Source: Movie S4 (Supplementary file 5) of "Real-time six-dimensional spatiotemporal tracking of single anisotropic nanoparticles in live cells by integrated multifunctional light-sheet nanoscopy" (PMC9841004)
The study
The authors build a light-sheet microscope that follows the position, speed and orientation of single, very small gold nanorods in living cells, and use it on bare rods and on rods coated with fucoidan, a sulfated polysaccharide.

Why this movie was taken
It follows a 5 nm × 15 nm fucoidan-coated rod at the upper membrane of a live human A549 lung cancer cell, without inhibitor, after 1 h of incubation with the rods. The signal is light scattered by the gold, not fluorescence. Top left, red (CH1, LSPR): scattering along the rod's long axis, 698 nm p-polarized light sheet. Bottom left, green (CH2, TSPR): scattering across its short axis, 532 nm s-polarized light sheet. The two channels are recorded simultaneously; each brightness depends on rod orientation. Right: intensity of each channel (RSI, arbitrary units) against time, axis 0 to about 35 s. Scale bars 500 nm. The cell outline is not shown.

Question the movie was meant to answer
How does a single coated rod move and change orientation over time at the upper membrane of a living cell?

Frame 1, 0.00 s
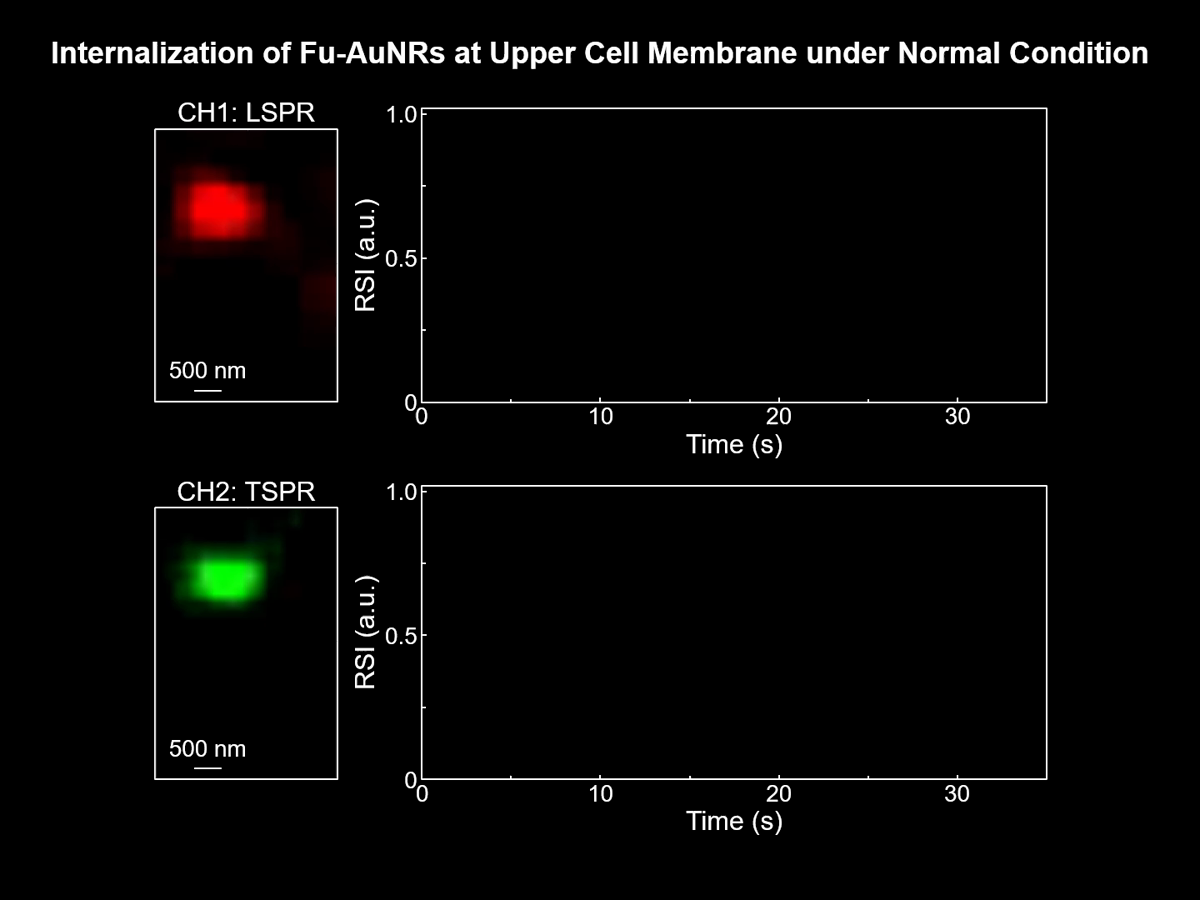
The system is the upper plasma membrane of a living A549 lung cancer cell with one fucoidan-coated gold nanorod at it, after an hour of incubation. The membrane is a fluid lipid bilayer crowded with glycoproteins and receptors and backed by cortical actin. In other cells, fucoidan's sulfate groups engage scavenger receptors and P-selectin; which partner holds this rod, if any, is unknown here. A loosely tethered rod should drift and tumble, while multiple bonds, actin corrals or a forming endocytic pit should restrict its sliding and turning. The long-axis (LSPR) and short-axis (TSPR) scattering together report that rotation, and the spot's position reports travel.

At the start, the rod scatters strongly in both channels from nearly the same place, as expected for a single particle. It probably lies at an intermediate tilt or turns faster than one exposure, though separate display scaling of the channels prevents reading an angle. The spot, over a micrometre wide, is blur around a 15 nm object, so it says nothing about the rod's size. A faint LSPR patch nearby may be cell scatter or another particle. The traces are still empty, so neither binding, motion nor the internalization named in the title can yet be judged.

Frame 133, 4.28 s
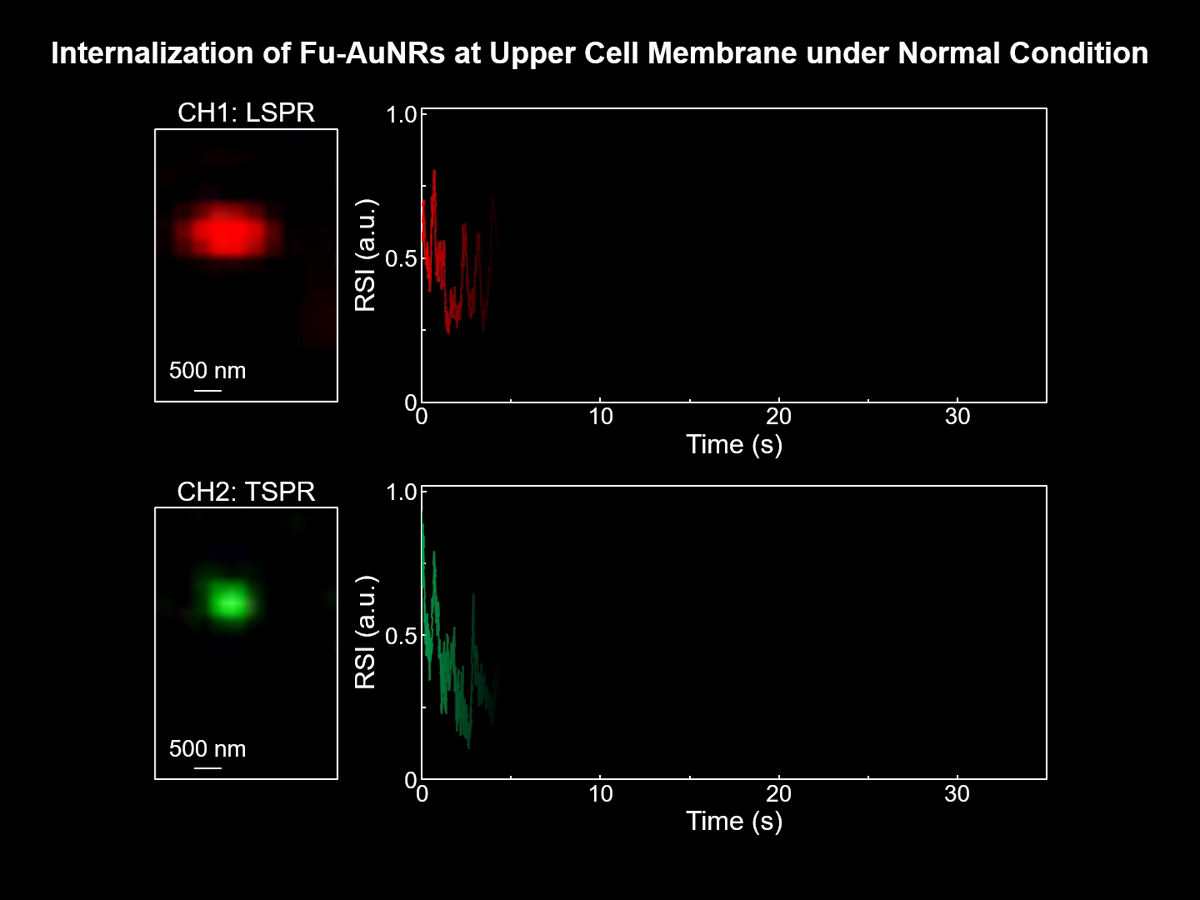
The rod probably makes a short slide along the membrane and then lingers, still changing orientation. LSPR and TSPR spots shift together by about 0.35 µm in two quick steps, at about 1.1 s and 1.8-2.0 s, and then creep by less than 0.1 µm. This stop-and-go motion would suit a receptor-bound rod carried by the fluid bilayer or cortex into a slower spot, such as an actin corral. The faint LSPR patch shifts the same way by about 0.5 µm within the same second, however, so movement of the whole cell or stage could explain much of it.

At first both signals largely rise and fall together, with a shared peak near 0.7 s, which could reflect a change in height within the light sheet or a turn that brightens and dims both. From about 2.4 s they fall out of step: LSPR rises while TSPR is near its minimum, then TSPR peaks near 2.9 s. Rotation explains that better, so the rod is probably not rigidly clamped. A second TSPR scatterer flickers up beside the rod, more than a micrometre away, around 2 s and fades again, so the rod is not the only thing scattering here. Uptake is not shown; a depth change alone would not prove it.

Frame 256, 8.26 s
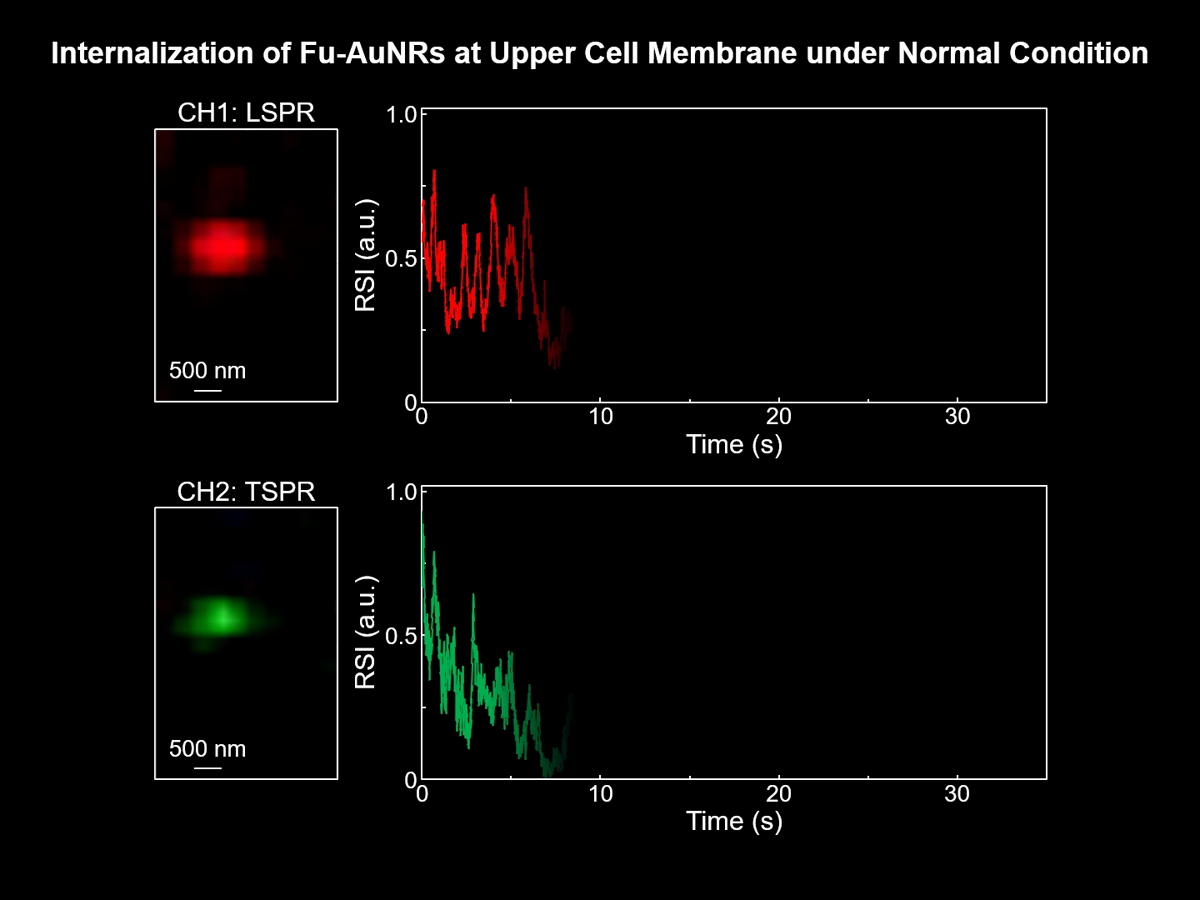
The rod keeps reorienting and creeps on by about 0.3 µm in the same direction as before. It goes in three small advances of about 0.1 µm, near 4.3-4.8, 5.8-6.3 and 7.5-8.1 s, with pauses between them. Repeated small shifts fit a receptor-held rod passing between neighbouring confined patches of membrane, or being dragged slowly by the cortex, though whole-cell or stage drift remains possible: the faint neighbouring LSPR patch has faded and no longer serves as a reference.

Until about 6 s, LSPR swings strongly while TSPR keeps a different rhythm; near 5.8 s LSPR climbs to a peak with TSPR close to its minimum, which strengthens the case for rotation on a flexible tether. Both then sink together, lowest near 7.0-7.5 s, and partly recover by 8.3 s, as the last small advance is made. The membrane may have carried the rod out of the sheet and back, or the rod may have turned: with crossed polarizations, some orientations dim both channels, so shared dimming is weak evidence for height. The rebound argues against completed, one-way uptake in this dip.

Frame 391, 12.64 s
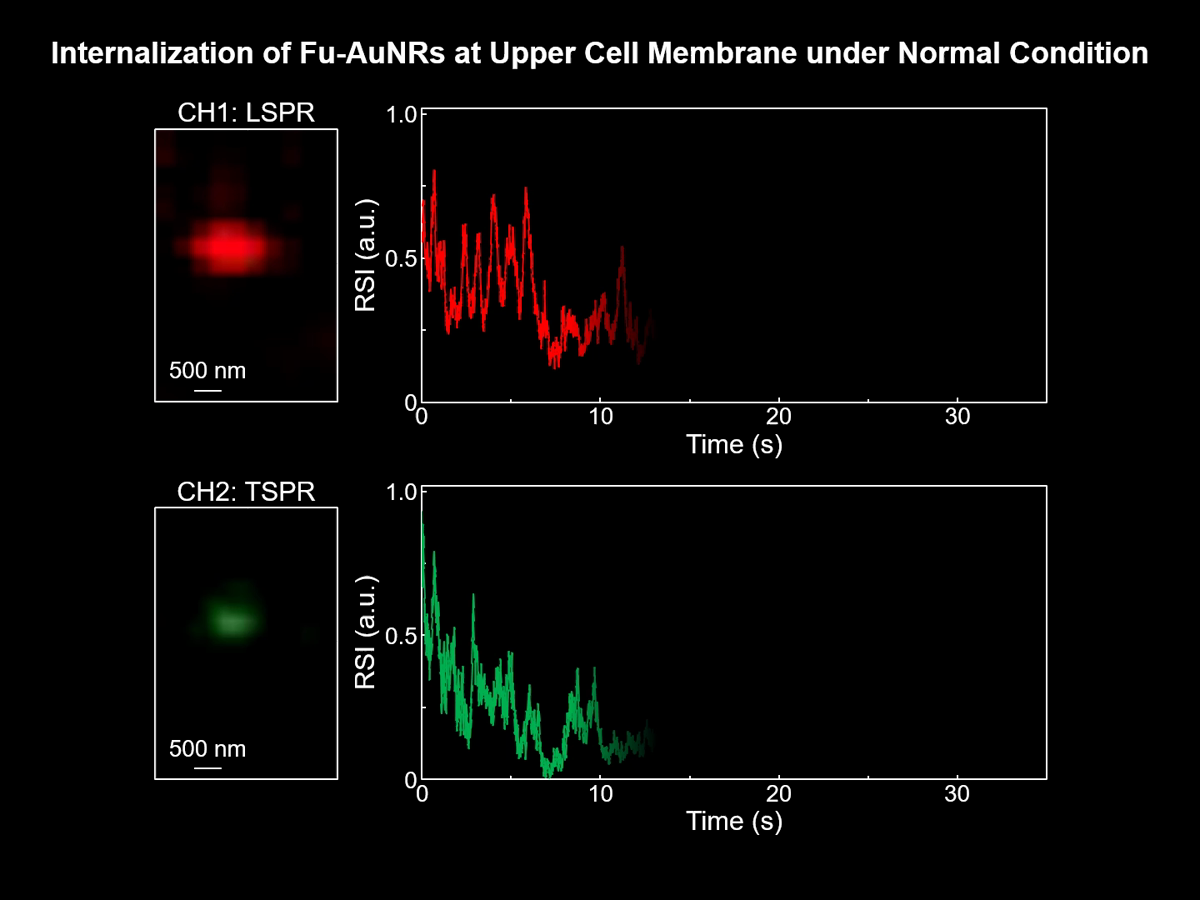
The rod wanders within one small patch of membrane and keeps turning. It stays nearly still until about 9.6 s, then hops about 0.25 µm sideways within roughly 0.3 s, seen in both LSPR and TSPR, and over the next 2.5 s shifts back and forth until it has largely returned. This fits a receptor-bound rod exploring a confined area a few hundred nanometres across, such as an actin corral or an early pit, though the movie cannot tell these apart.

TSPR peaks twice, near 8.7 and 9.6 s, and falls to about 0.1 around the time of the hop, then stays low, so the move and a turn probably go together. A faint TSPR shoulder beside the main spot from about 10 s means that a second scatterer could pull on the apparent position. LSPR instead climbs in two stages to about 0.54 near 11.2 s, then drops by about 12.2 s. A sharp LSPR peak with flat TSPR is hard to explain by height alone, so the tether probably still lets the rod swing. Peaks in both channels are lower than in the first 6 s. Added bonds or early membrane wrapping could be narrowing its range of tilts, or it may sit dimmer in the sheet. The LSPR recovery shows that the rod has not left the sheet, but neither supports nor excludes early uptake.

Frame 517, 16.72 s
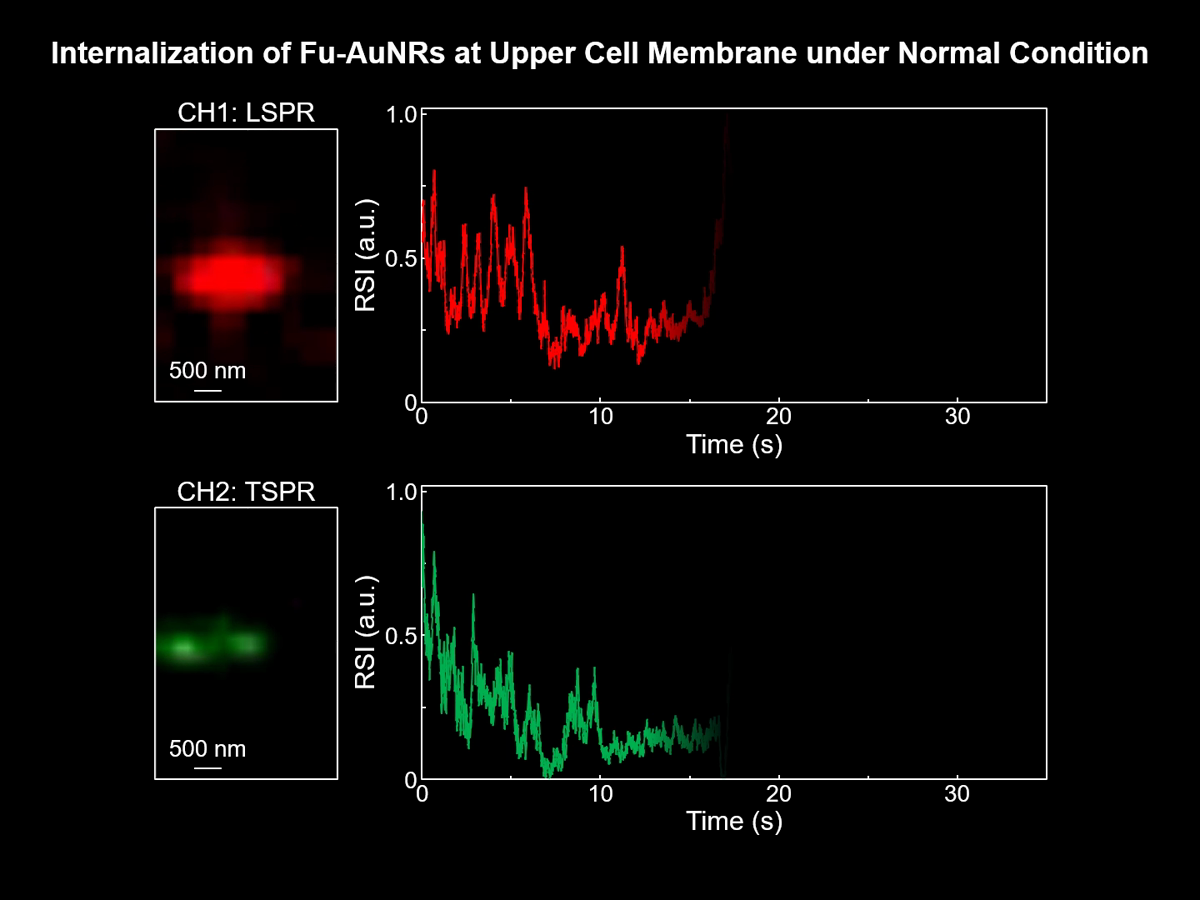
The rod goes through a quiet phase and then something abrupt happens at the membrane. From about 12.5 to 15.5 s LSPR stays around 0.2-0.35 and TSPR around 0.1-0.2, without the earlier large swings, while both spots slide slowly sideways by about 0.25 µm. That is roughly 0.1 µm/s, close to the 0.08 µm/s of a virus particle drifting with actin flow on another cell type (PMC2777510), so slow cortical drag is plausible. Extra receptor bonds or early wrapping could be limiting rotation, although tumbling faster than one exposure would also flatten both traces. Transferrin-coated rods in other cells also pass through a quiet phase inside clathrin-coated pits, but it lasts tens of seconds (PMC5638882), far longer than this one.

LSPR begins to brighten before any fast movement, then climbs steeply to near 1.0 by about 17 s, while TSPR stays low and dips to near zero. From about 16.3 s both signals set off rapidly, covering about 0.5 µm in 0.4 s. The rod may have been released from its patch and tilted its long axis toward the p-polarized light. However, a second TSPR spot appears beside the rod just as the rod's own TSPR dims, at first about 1.3 µm away, and closes toward it. A second particle or a scattering cell structure has therefore probably arrived, and LSPR is no longer a safe readout of one rod's angle. A whole-cell or stage shift remains possible, and uptake is still not shown.

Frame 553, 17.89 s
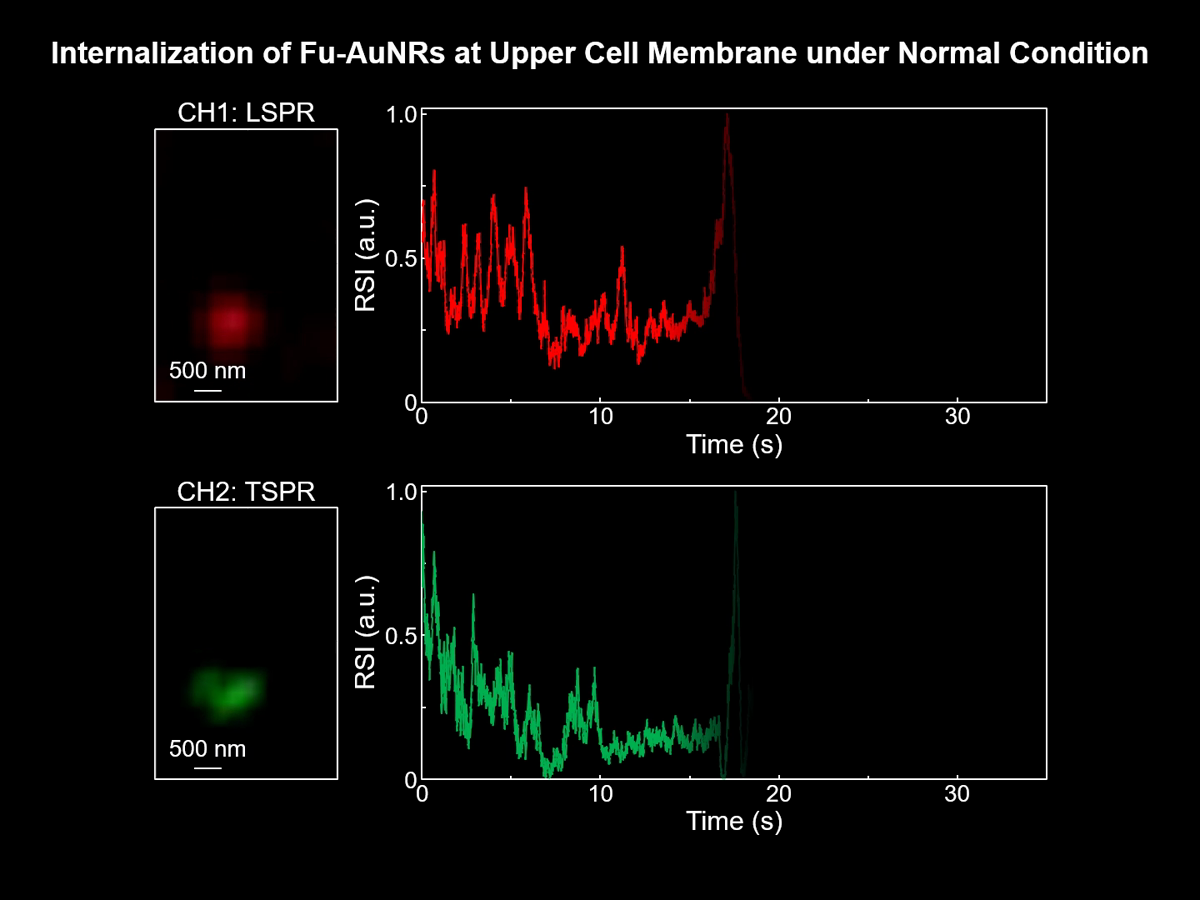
The rod is probably still attached to the cell, but no longer held in its earlier patch. LSPR and TSPR travel together by about 0.8 µm over 1.2 s, completing a steady glide of some 1.5 µm that began near 16.3 s. A freely diffusing particle this small should leave the field almost at once, so release from a confined patch is more likely than release from the membrane. At about 0.7 µm/s the glide is nearly ten times faster than the actin-driven surface drift measured for a virus (PMC2777510), but close to the 0.8 µm/s of an early-endosome kinesin in vitro (PMC10662051). Motor-driven transport would fit it better than cortical flow, though speed alone does not identify a motor. A very faint LSPR patch ahead of the rod seems to stay put, which argues weakly against stage drift. The neighbouring TSPR spot instead advances with the rod while closing on it, so a common carrier or a moving piece of cell surface could bear both.

On the plotted clock, which lags the images by about 0.35 s here, LSPR peaks near 17.1 s and falls steeply, while TSPR rises from near zero to its maximum near 17.6 s. That handover suggests a large turn, but the two TSPR spots merge at the same moment, so the neighbour may supply part of the peak. TSPR then collapses near 18 s to two faint lobes and starts to brighten again as LSPR falls toward zero, so depth or tilt may contribute. Uptake would fit, but is not demonstrated.

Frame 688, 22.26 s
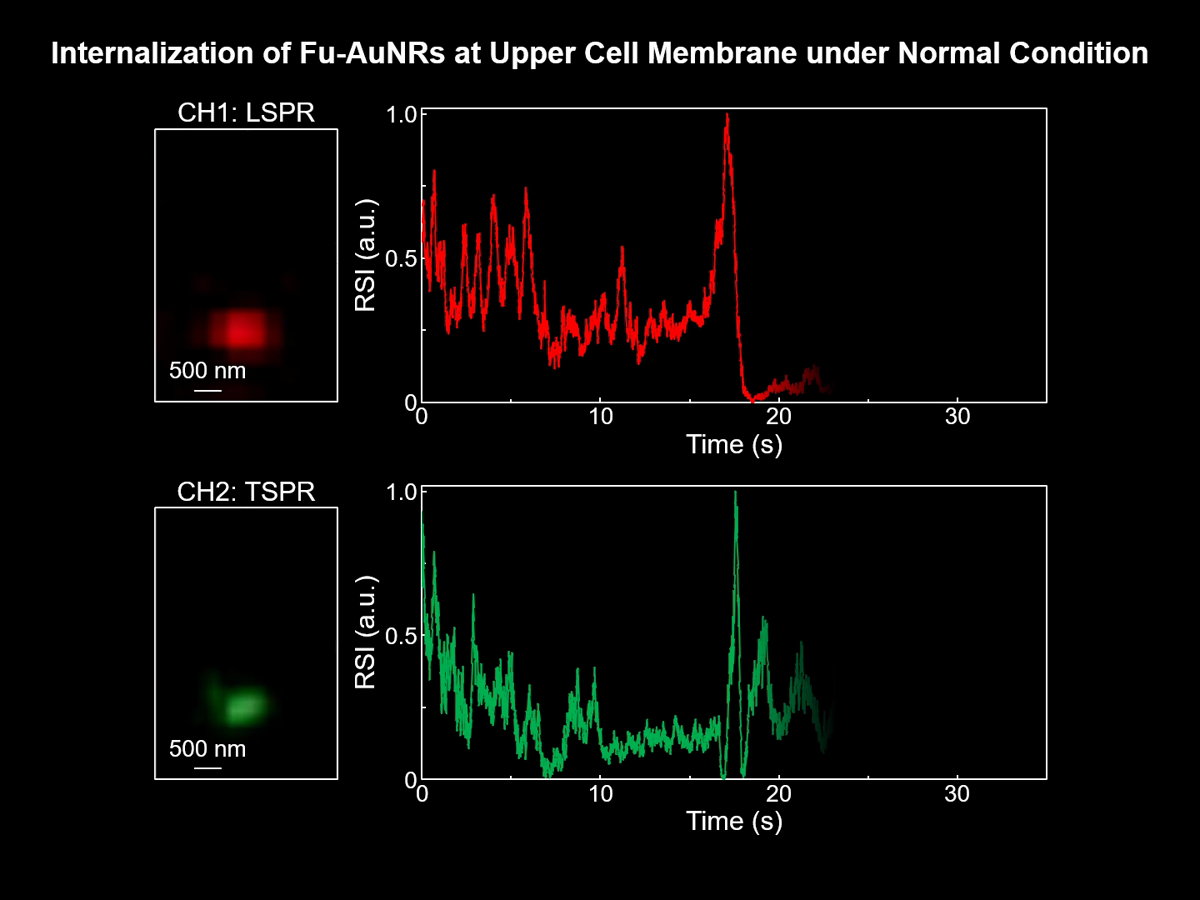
The rod's fast glide ends, and it settles into a new patch, probably still attached to the membrane or to something just beneath it. LSPR and TSPR together creep only about 0.3 µm over more than 4 s, far slower than the preceding glide.

The rod now scatters in a different pattern. LSPR stays below about 0.15, recovering only slightly, while TSPR swings to about 0.55 near 19.2 s, dips near 20 s, returns to about 0.45 near 21.3 s and falls again. A change in depth should affect both channels, so these swings suggest a rod still wobbling, around a tilt that keeps its long axis poorly excited. The LSPR spot remains clear in the image despite the low trace, so near-zero values do not mean that the rod has gone.

A faint TSPR shoulder comes and goes beside the main spot, so a neighbouring scatterer may still contribute. Arrest after a glide could reflect recapture by cortical actin, a forming pit or a vesicle; internalization remains unproven.

